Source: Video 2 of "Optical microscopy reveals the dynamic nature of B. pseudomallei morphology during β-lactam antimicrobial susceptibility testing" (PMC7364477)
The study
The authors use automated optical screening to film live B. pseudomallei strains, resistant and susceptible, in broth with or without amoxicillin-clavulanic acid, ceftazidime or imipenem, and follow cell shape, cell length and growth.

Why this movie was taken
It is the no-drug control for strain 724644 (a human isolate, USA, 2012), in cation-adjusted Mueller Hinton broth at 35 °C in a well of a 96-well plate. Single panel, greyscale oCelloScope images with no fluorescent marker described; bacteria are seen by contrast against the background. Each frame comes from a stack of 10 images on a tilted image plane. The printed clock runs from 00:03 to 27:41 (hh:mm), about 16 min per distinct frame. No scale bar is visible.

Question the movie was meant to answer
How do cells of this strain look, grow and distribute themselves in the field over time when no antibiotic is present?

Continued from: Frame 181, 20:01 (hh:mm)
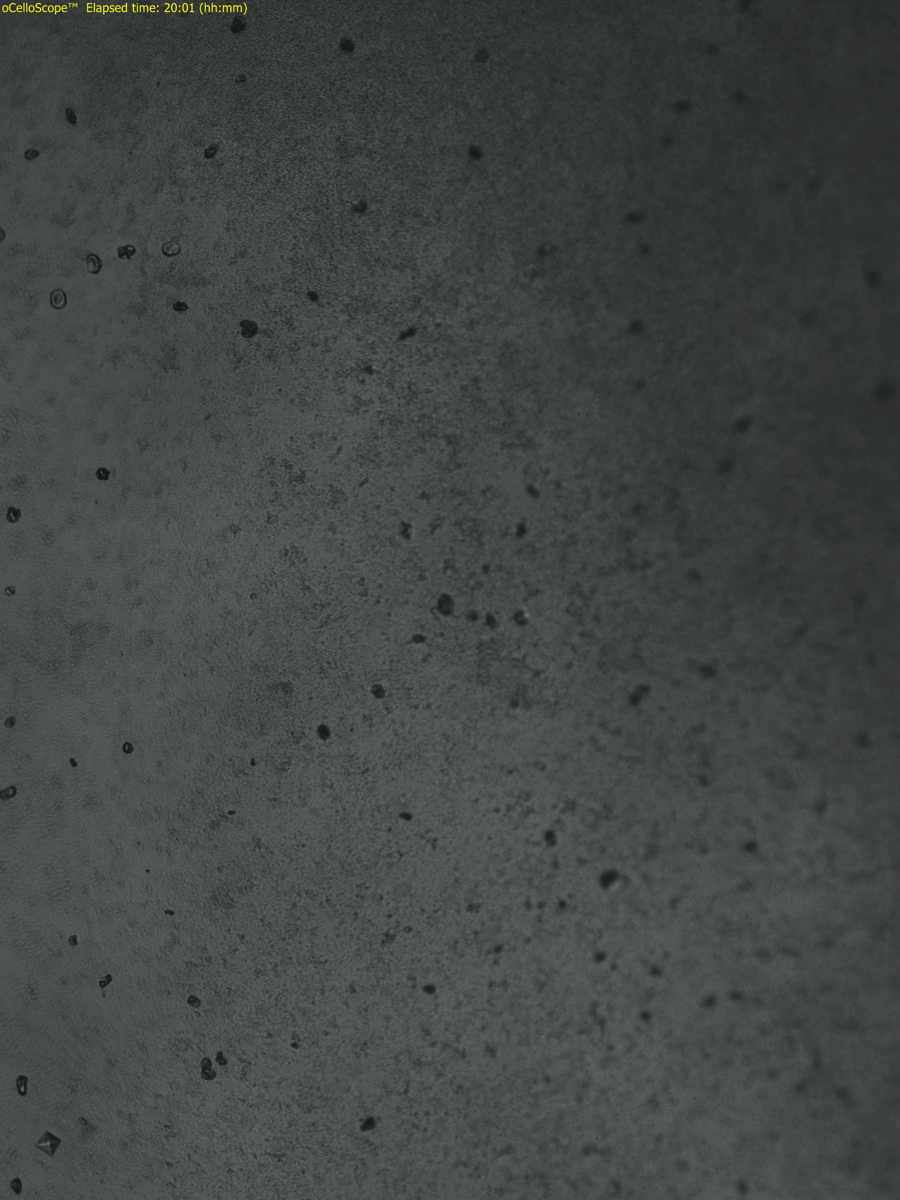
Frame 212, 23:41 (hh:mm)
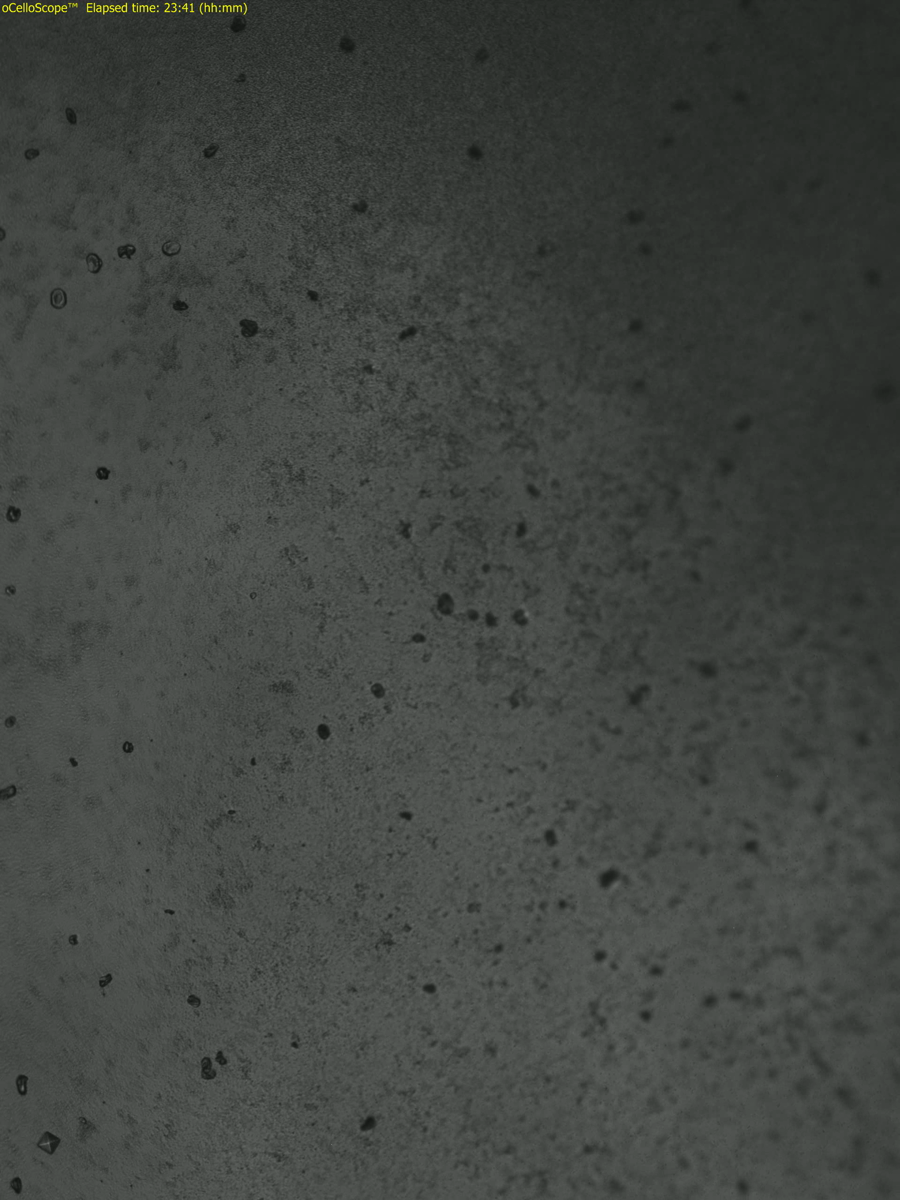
The culture is still in stationary phase, with no sign of net growth, population collapse or late filamentation, and its cells continue to come to rest. The rearranging part of the grain falls by about a third, while the clumps strengthen at the sites they held at 20:01. Those sites still mostly differ from the early microcolonies, so continued settling onto new aggregates fits better than old colonies showing through. Loss of suspended cells to a layer above or outside the focal plane could also contribute.

The shade deepens in the upper right corner and gains a clearer edge, with a narrow band just inside that edge brightening slightly. It could be a retreating pellicle or a thick patch of respiring cells near the surface, and changing light remains an alternative.

The mineral now changes in one place only. The faceted body, constant in size since 15:21, begins to lose its sharp corners at about 23:00 and is slightly smaller by 23:41, while its rounder neighbours keep their outlines. One crystal dissolving beside stable ones suggests two mineral forms. My guess is that the bipyramid is weddellite, the metastable calcium oxalate dihydrate, and the rounder bodies the more stable monohydrate, whewellite; both forms occur together in other work (PMC8401856). Cells may survive here on slow maintenance metabolism, but these images cannot show viability.

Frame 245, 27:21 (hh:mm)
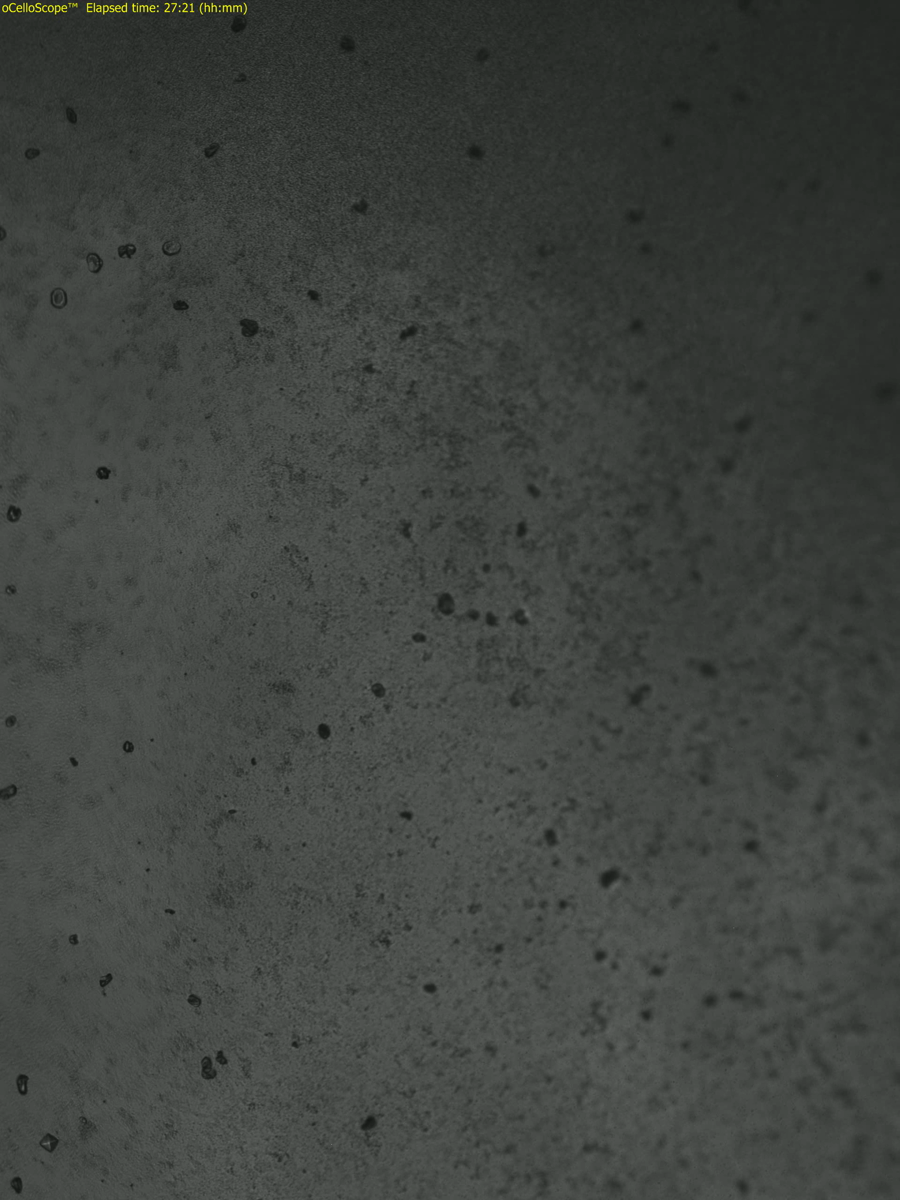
The culture stays in stationary phase to the end of the interval, with no visible net growth or population collapse, but its chemistry is still moving: the faceted crystal is dissolving. Its corners round and its edges shorten steadily, and it loses about a quarter of its visible area at the same site. The oval and ring-like bodies around it keep their size on average, so loss of focus or light cannot explain the shrinkage. The spent broth must be undersaturated for the bipyramid but not, visibly, for its neighbours. That supports the guess of a metastable dihydrate dissolving beside a more stable monohydrate; a local pH change or a different salt in this one crystal would also fit.

The clumps toward the lower right hold their sites and contrast, as settled aggregates should, and the rearranging grain weakens only slightly further. The upper-right shade wavers instead of following a trend: it deepens until about 24:41, clears somewhat by 26:01, then deepens again. Loosely suspended cells or changing light could do this; it gives little support to a steadily retreating pellicle.

No late filaments or swollen cells stand out. The useful no-drug shape baseline remains the early, sharply focused short rods and chains, because single cells cannot be measured in this dense culture.

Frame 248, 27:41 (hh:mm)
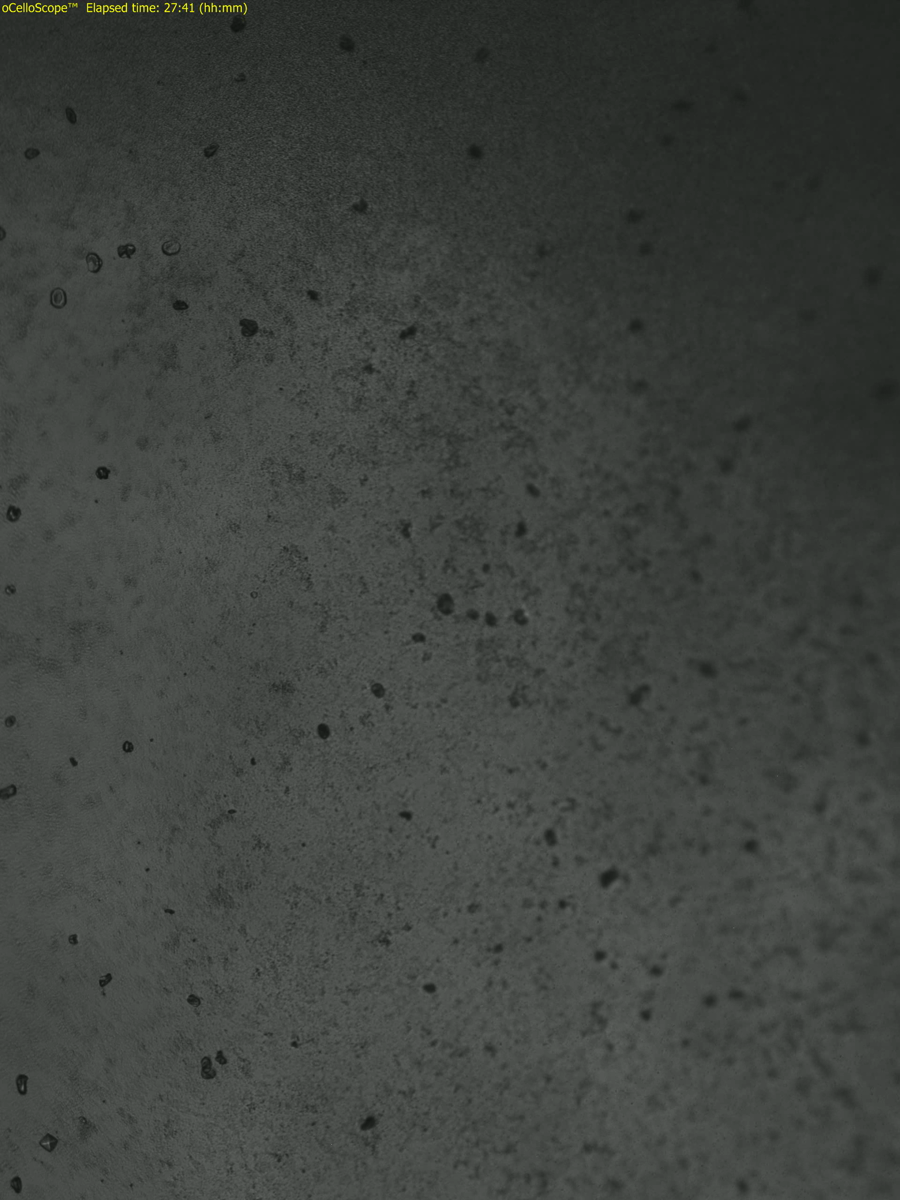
The culture ends in stationary phase: over these last 20 minutes the cells show no net growth, collapse or change of form. The cell-sized grain persists, and the clumps and probable crystals keep their sites and outlines; the rounded, shrunken bipyramid changes too little in one step to measure. The upper-right shade deepens slightly. This is a single step, so it is probably another small wavering of suspended cells or of the light. The rearranging part of the grain is now less than half as strong as when the crystals appeared, so fewer cells are probably moving in view.

Without drug, then, strain 724644 first grew as short rods and bent chains, built open microcolonies, then filled the broth until individual cells were hidden, and finally formed fixed clumps. No long filaments or swollen cells were evident while shape could be judged. The late plateau probably reflects nutrient and oxygen limitation, but the movie cannot show whether the cells are dividing slowly, dormant or dead, because dead cells that keep their walls would still scatter light.

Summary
*B. pseudomallei* rods lengthen by inserting wall at their sides, then build a septum at midcell and divide. With no β-lactam blocking wall cross-linking, strain 724644 appeared to keep these steps balanced. A sparse inoculum at 00:03 settled over about two hours, when visible specks rose roughly eightfold with little change in size. By 03:40 the cells were short rods, pairs and V shapes, and by 07:20 growth in place had turned them into open, branched microcolonies of bent strings. The broth began to dim after about 06:20; the colonies stopped spreading by about 08:40, and from about 09:40 a moving, cell-sized grain filled the gaps. By 13:00 a nearly continuous dense suspension veiled most colonies. More than 60 compact bodies, probably crystals, appeared between 14:01 and 15:21, as darkening was ending. From about 16:41 to 27:41 the culture stayed on a plateau, probably in nutrient- and oxygen-limited stationary phase, while the moving grain weakened, new fixed clumps formed, and one faceted crystal later began to dissolve.

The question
The movie answers partly. Without antibiotic, the cells look like short rods, single, paired or in short bent chains, with no long filaments or swollen cells evident while shape can be judged (best at 03:40 and 07:20). Growth passes from a short lag through settled microcolonies to dense suspension and a plateau (00:03, 07:20, 13:00, 16:41 to 27:41). Settled groups gain dark material with a doubling time of roughly an hour between 02:40 and 05:40, which is an optical estimate, not a cell count. The cells start scattered, cluster where they divide, fill the field unevenly, and end partly as fixed clumps. Cell length in micrometres and septa cannot be obtained: there is no scale bar, the tilted plane blurs much of the field, and turbidity hides single cells after about 10:40. Viability at the plateau is also unknown.

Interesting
First, the culture probably precipitated mineral, perhaps in two forms. A faceted bipyramid kept its size from 15:21 to about 23:00, then lost about a quarter of its visible area by the end, while the oval and ring-like bodies held their size. I am confident of the shrinkage and fairly confident of crystals. Metastable calcium oxalate dihydrate dissolving beside stable monohydrate, fed by quorum-controlled oxalate secretion, is a guess; struvite is an alternative. Raman spectroscopy, a sterile-broth control and an oxalate-deficient (*obc*) mutant would test it.

Second, daughters stayed together as bent chains and open, branched colonies, suggesting delayed separation or pole-to-pole adhesion. I am confident of the clustering, less so of the cause. Membrane and wall dyes at high magnification, with mutants in septum-splitting amidases or adhesins, would distinguish these.

Third, growth seemed to move from colonies to suspension between about 06:20 and 10:00, and cells later seemed to come to rest. After about 15:00 the grain that rearranges within 20 minutes fell to less than half its strength, and fixed clumps built up at mostly new sites. I am fairly confident of the change, less so that settling or biofilm formation caused it. Fast imaging, nonmotile (*fliC*) mutants, oxygen sensing and a cell-free lighting control would test it.

